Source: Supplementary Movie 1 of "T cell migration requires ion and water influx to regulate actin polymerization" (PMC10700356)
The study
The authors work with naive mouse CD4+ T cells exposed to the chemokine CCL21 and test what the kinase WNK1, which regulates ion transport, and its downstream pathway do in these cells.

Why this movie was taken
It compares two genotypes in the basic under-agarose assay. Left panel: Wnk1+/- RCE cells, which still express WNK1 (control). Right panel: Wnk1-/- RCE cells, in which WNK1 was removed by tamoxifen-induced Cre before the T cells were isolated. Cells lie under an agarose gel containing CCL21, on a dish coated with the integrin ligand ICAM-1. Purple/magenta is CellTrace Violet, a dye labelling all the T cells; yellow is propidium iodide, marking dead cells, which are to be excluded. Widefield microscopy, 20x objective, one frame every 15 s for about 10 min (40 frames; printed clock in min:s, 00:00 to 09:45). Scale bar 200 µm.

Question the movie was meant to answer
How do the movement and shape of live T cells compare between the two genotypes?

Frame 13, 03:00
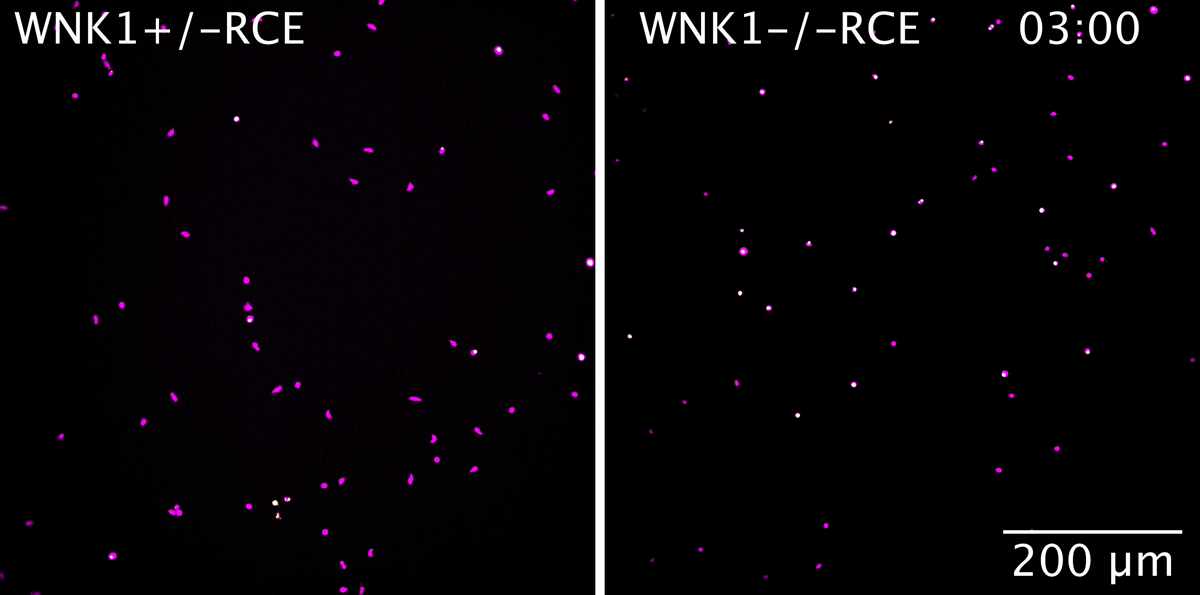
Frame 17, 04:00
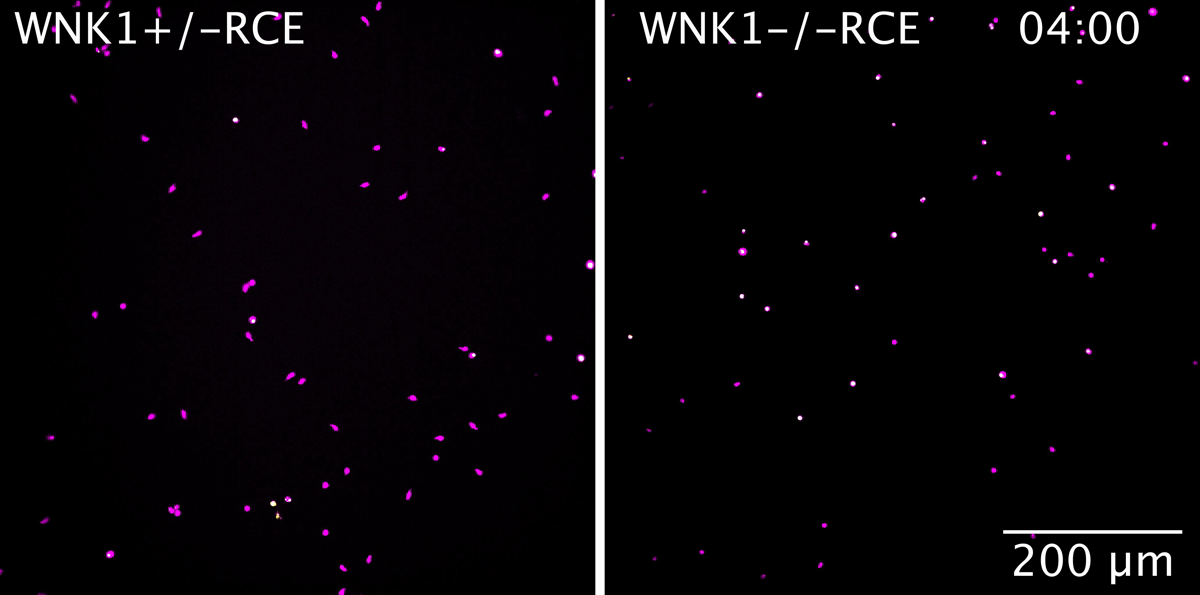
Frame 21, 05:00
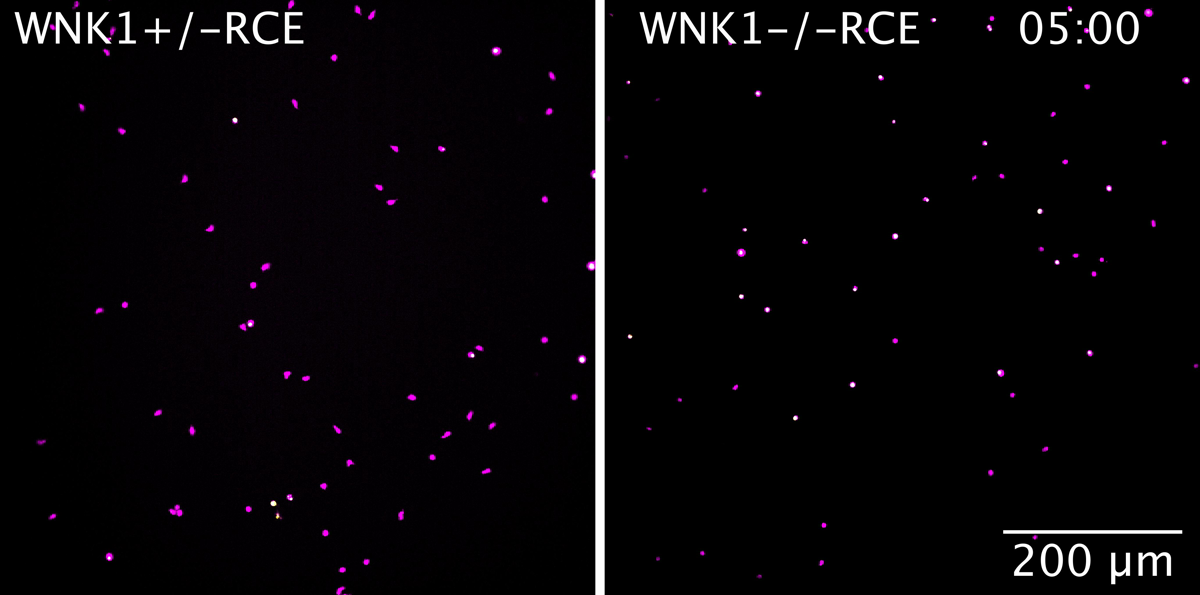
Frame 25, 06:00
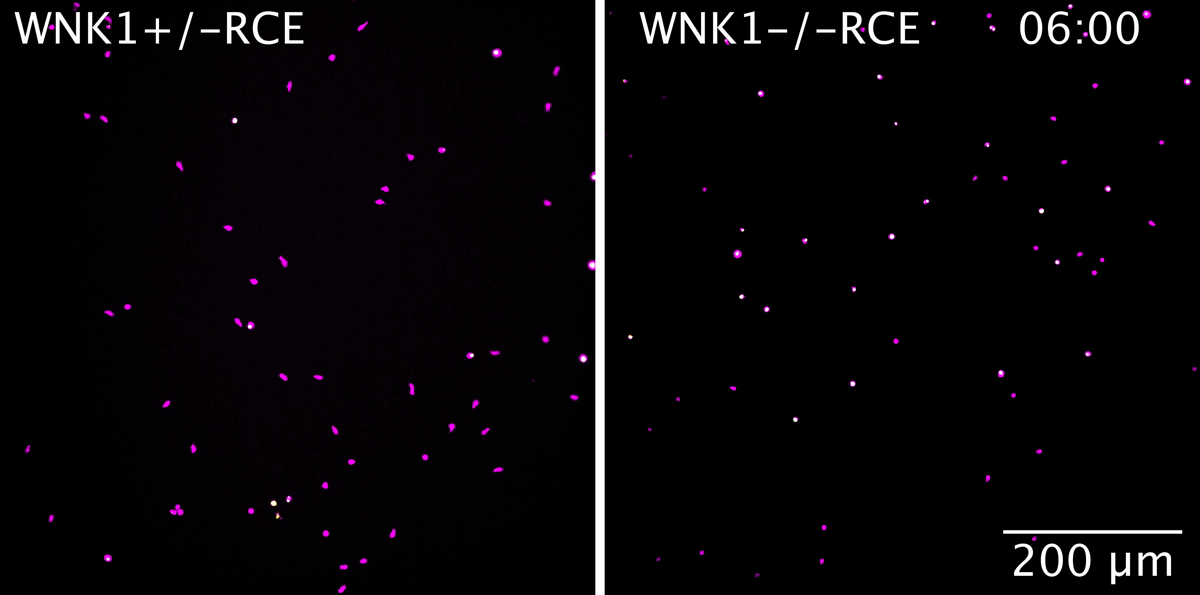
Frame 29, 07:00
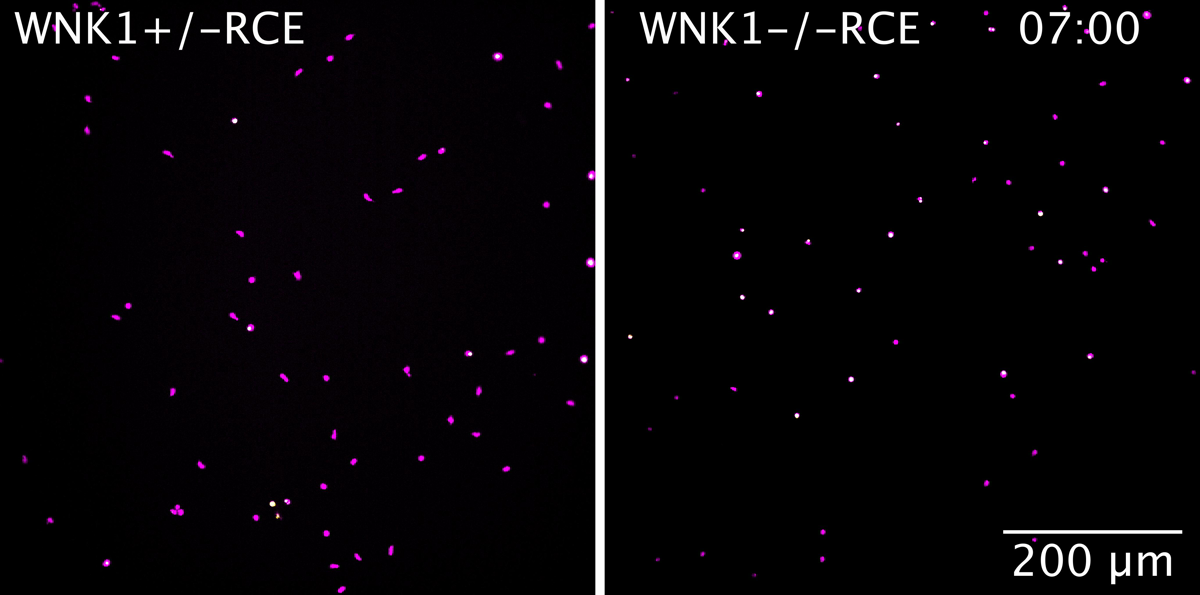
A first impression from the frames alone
A fast control cell stops and a stalled neighbour starts moving when the two meet. Frames: one control cell crawls about 75 µm toward a nearly stationary live cell until about 03:45. It then stops, and keeps bending and swinging with little net travel almost to the end. The neighbour had moved very little for three minutes. From around the time of contact it leaves on a fairly straight course away from the arriving cell, at several µm per minute. The notes treat contacts as harmless chance meetings and describe the stuck long cell separately, but here the two cells seem to exchange states. Inference: contact may reset the arriving cell's front while giving the resting cell a rear, and so a polarity axis pointing away. The main alternative is a locally sticky patch that holds whichever cell sits there. One pair cannot exclude coincidence.

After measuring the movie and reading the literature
Two T cells pass close; no proven exchange
A fast T cell really does halt beside a slow one that later moves off, but this is one pair out of six close passes, the two never visibly touch, the slow cell had begun drifting about two minutes earlier, and five other T cells in the field stop as abruptly with nothing near them.

Contact itself cannot be tested here: the dye fills the cell body and there is no membrane image, front marker or calcium signal. Only six fast/slow close passes exist in the control panel, so a moderate effect cannot be excluded either.

What is seen is one pair. A T cell crawling at about 22 µm/min stops at 04:00, at its closest approach to a small, slow cell, and moves only 11 µm net in the next five minutes while bending on the spot. The slow cell ends 37 µm away. The first reader saw this correctly.

The proposed exchange on contact does not follow. The labelled bodies stay at least 5 µm apart with background between them. The neighbour began to drift at about 01:45-02:15, when the gap was still 23-34 µm, and its net speed does not step up at closest approach (6.6 before, 5.4 µm/min after). Its fastest phase follows a minute later and does point away, which suits the first reader; the course then curves. The arriver was making a glancing pass, 57-79 degrees off the neighbour.

Stops need no partner. Five other control cells stop from fast crawling with no detected object within 33 µm; four stay nearly still for three minutes. Stops occur in 1 of 6 close pairs against 21% of 554 distant pairs, and starts in 4 of 6 against 63%. A stop and a start within 45 s of each other occur in 1 of 6 close pairs; the distant rate is 3-6% per time point and 10% of pairs at any time. The close figure is nominally higher, but one hit in six passes would arise by chance with probability about 0.17-0.31, before allowing for its selection after the fact. In one pair that really overlaps, the fast cell passes on and the stalled cell does not leave. A sticky patch holding both cells fits poorly, since their resting sites are 14 µm apart; one holding only the arriver remains possible.

The best reading is therefore coincidence between two independently switching cells, at about 80%; the cause of either switch is untested. The other movies do not help: movie 2 could not be tracked reliably in projection, and movies 3 and 5 show single cells.

The paper plots both paths in Supplementary Fig. 2a without comment. Contact-free pausing of T cells is published, with a calcium mechanism in human cells. What remains new is small: that such isolated stops occur in five cells of this assay.

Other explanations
Contact resets polarity / contact inhibition of locomotion (about 8%). For: stop at closest approach; later burst away. Against: 5-7 µm dark gap, drift begins before approach, no step at closest approach, 0 of the other 5 close pairs show an exchange. Needed and missing: membrane image.
Locally sticky patch (about 6%). For: arriver dwells at one place for 5 min while remodelling. Against as one cause for both cells: resting sites about 14 µm apart (285,376 and 292,387 px), more than a cell width. A patch holding only the arriver is not excluded.
Non-contact influence such as local CCL21 depletion (about 4%). For: neighbour drifts away while the arriver is 23-34 µm off. Against: near/far start counts do not differ clearly. CCL21 not imaged.
Tracking swap, drift or display artefact (about 2%). Against: two separate objects in every frame, still objects hold still, size difference kept (about 53-69 against 42-49 px).

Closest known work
Nearest opened: PMC5747518 (passages): human T cells in microchannels pause without extrinsic contact, linked to Orai1 calcium signals; stop-and-go motion of mouse T cells in lymph node. Same: fast T cells pause with no partner. Differs: human cells in channels, calcium measured. What is left as new here: only that naive mouse CD4 cells on ICAM-1/CCL21 under agarose also make such stops (5 isolated cells), a small extension.
PMC5647329 (passages): CD8 effector T cells in lung alternate confined and straight motion. Same: state switching. Differs: effector cells, tissue.
PMC4398973 (passages): fly hemocyte contact inhibition needs lamella contact, is synchronised, and was not seen on the lamella of a static cell. Same: the idea proposed. Differs: here no visible contact, no synchrony, near-static target.
PMC7669268 (search abstract only): cytotoxic T cells recruit each other by CCL3/CCL4; PMC7237209 (search abstract only): persistent T cell speed differences.
My searches returned no paper on collision outcomes of naive T cells under agarose; that is a limited search.

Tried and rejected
The cell passing the bright PI-positive cell at (250,318) px looked like the reported pair, but it passes over the stalled cell and leaves it; kept as counterexample. A strict same-frame null (70 of 8,959 pair-times, 0.8%) makes the event look rarer, but demands exact simultaneity; per-pair and ±45 s versions used instead. Varied thresholds: close-pair exchange 0-1 of 6-9 against 6.7-13.5% of distant pairs. Knockout panel: 3 fast windows from one cell, useless. Movie 2 vehicle tracking: unvalidated, not used.

